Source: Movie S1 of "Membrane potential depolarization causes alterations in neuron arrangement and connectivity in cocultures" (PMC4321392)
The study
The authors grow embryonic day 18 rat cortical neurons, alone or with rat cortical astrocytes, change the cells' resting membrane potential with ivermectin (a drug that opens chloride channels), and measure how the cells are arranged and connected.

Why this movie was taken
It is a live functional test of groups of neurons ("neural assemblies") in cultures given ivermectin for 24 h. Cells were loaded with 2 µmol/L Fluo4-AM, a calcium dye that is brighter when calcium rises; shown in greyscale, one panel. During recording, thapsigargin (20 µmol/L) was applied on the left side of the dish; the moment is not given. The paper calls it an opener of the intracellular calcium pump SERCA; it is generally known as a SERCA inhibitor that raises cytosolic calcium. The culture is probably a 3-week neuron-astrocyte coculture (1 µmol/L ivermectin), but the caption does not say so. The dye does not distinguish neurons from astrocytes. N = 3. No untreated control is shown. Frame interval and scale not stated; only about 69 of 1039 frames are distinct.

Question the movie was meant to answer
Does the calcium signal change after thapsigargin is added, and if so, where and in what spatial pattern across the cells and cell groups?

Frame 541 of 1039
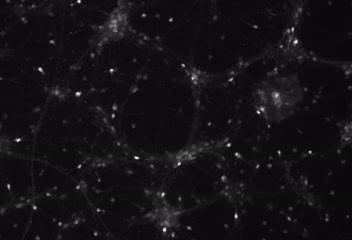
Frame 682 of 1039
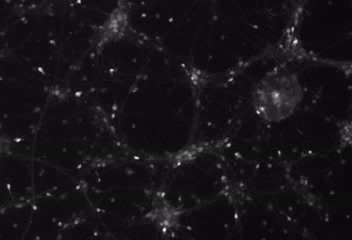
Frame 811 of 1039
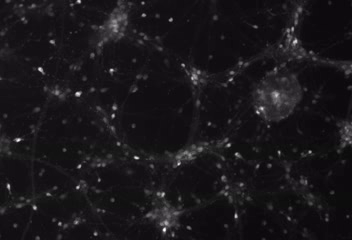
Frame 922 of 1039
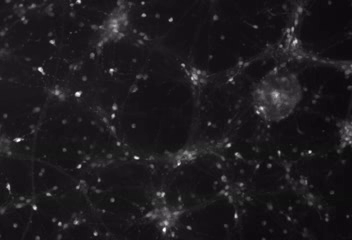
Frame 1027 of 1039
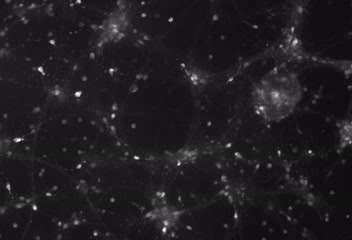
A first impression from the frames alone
Cells brighten slowly, then lose their Fluo4 signal abruptly one at a time. Seen: per the notes, about a quarter of the tracked cells collapse within one or two distinct images, mostly after a steady rise, while touching or adjacent cells stay sharp. Most end below their starting signal. Established: calcium returning to rest would bring Fluo4 back only to baseline, whereas a ruptured membrane loses the dye. Inference: each cell probably passes a threshold of calcium overload and its membrane fails. Detachment or sudden dye export remain alternatives. The background describes a functional calcium test, so an apparent all-or-none loss of cells during the recording is unexpected and changes how the assay reads.

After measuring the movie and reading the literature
Cells brighten, then abruptly lose their dye
In this one calcium movie 51 of 301 measurable cells lose at least half of their dye signal within a few images, mostly after brightening and usually ending dimmer than they began once the rising background is subtracted, which fits leaking, dying cells, although no death marker or control was used.

What cannot be tested comes first. This is one movie, with no death marker, no calcium-independent dye, no vehicle control and no stated frame interval. That cells lose signal is seen; that their membranes fail, and why, is inferred.

The file holds about 35 real images; the other frame changes are compression refreshes. Among 301 sufficiently bright spots, 51 lose at least half of their background-subtracted signal within two images and stay low; the same detector on time-reversed traces finds two. The typical collapsing cell doubles over about 15 images and then falls to about a third of its starting level. Unsubtracted light drops in all 51, and the light leaves apertures of every size, while cells beside them remain sharp. 'About a quarter' holds only if slower losses are counted (71/301). Follow-up is short: 33 of the 51 have at least four later images, and all 33 stay low.

Whether cells end below baseline matters, because calcium recovery alone should stop there. After background subtraction 44 of 51 do. Without it only 10 of 51 do, because the background rose meanwhile by about 11 grey levels. I think subtraction is right for light from the medium above the cells, but the claim rests on it.

Membrane failure with dye loss remains the best explanation, at about 65%. Two supports did not survive checking. Broadening of fading spots is what simple dimming predicts, and the link between rising background and collapses disappears after detrending; lost cell light covers only about 8% of the background gain. A local dye cloud is not secure.

The first reader's calcium threshold is not established. Relative peaks vary widely and 86 of 250 survivors exceed the collapsers' median, and onset does not predict collapse time. Yet 45 of 51 collapsers had risen more than the median survivor at the same image, a comparison biased by timing at a peak, so calcium load may contribute. Collapse is earlier towards the drug side (rho 0.41) but not more frequent there (p 0.84). Drug or solvent damage and phototoxicity stay open.

The source paper reports only a propagating wave; none of its Figures 1-5 shows this experiment. Indicator loss on lysis is a recognised exclusion criterion in cortical neurons (PMC9313431). This is a new case of a known kind. Its use is a caution: late changes in 51 of 301 cells may reflect cell death rather than connectivity.

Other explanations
Rivals to membrane failure (with the 65%, these sum to about 100%):
1. Dye export, compartment loss or quenching/acidification in intact cells, about 12%. For: can go below baseline; no marker excludes it. Against: abruptness and cell-by-cell timing.
2. Detachment or movement out of focus, about 10%. For: no second marker or z-stack. Against: flux lost in all apertures (51, 51, 50 of 51), neighbours sharp.
3. Return of calcium towards rest, about 7%. For: unsubtracted light ends at or above start in 41/51. Against: 44/51 below baseline after subtraction.
4. Codec, drift, saturation or background artefact, about 3%. Against: 51 forward vs 2 reversed; unsubtracted light falls in 51/51.
Remainder about 3% unlisted.
Causes of membrane failure, all untested: (a) calcium overload: collapsers rose more than survivors in relative terms, 45/51, but onset of rise does not predict collapse time (rho 0.04, p 0.80); (b) direct damage by concentrated drug or solvent: collapse is earlier towards the drug side (rho 0.41), but not more frequent there (p 0.84), and the vehicle is not stated; (c) phototoxicity: no control, but the timing gradient in x is not expected from even illumination.

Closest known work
Nearest: PMC9313431 (opened): rat cortical neurons under glutamate; an exclusion rule for cells that 'underwent lysis and lost the fluorescent indicator' (one cell, plus a few that lysed later). Same: indicator loss read as lysis in single cortical neurons. Differs: glutamate, protease reporter with calcium imaging, rare, not analysed.
PMC7773986 (opened): HeLa cells, genetic calcium sensor; large calcium rise, blebbing, then loss of cellular fluorescence during infection. Differs: cell type, trigger, sensor, time scale of hours.
PMC7343937 (opened): cerebellar granule neurons, 2 uM thapsigargin used as a death inducer; strong calcium rise, no caspase-3 activation; no dye loss in passages read.
PMC5735122 (opened): cortical neurons, 1 uM thapsigargin, maintained calcium rise by store-operated entry; no collapse in passages read.
PMC4340272, PMC6294780, PMC10987646: abstracts only.
Left as new: the count and timing of such losses (51/301) in a thapsigargin-treated, ivermectin-pretreated culture, in one movie.

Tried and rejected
Fixed calcium threshold and terminal surge: not supported. Swelling before collapse: absent (width 3.48 -> 3.36 px). Broadening as evidence of leakage: withdrawn, same as simulated dimming. Background tracking collapses as evidence of dye release: withdrawn after detrending and a light budget of about 8%. Local dye halo: suggested in a check, not secured in a check (p 0.049 and 0.065 at 5-7 px; only 6 isolated cells). Neighbour contagion: marginal. Left-right wave of rise onset: absent with a crude onset detector (rho 0.02, p 0.72, 255 cells). Higher collapse fraction on the drug side: absent (p 0.84). Defocus, drift, saturation and codec: rejected.

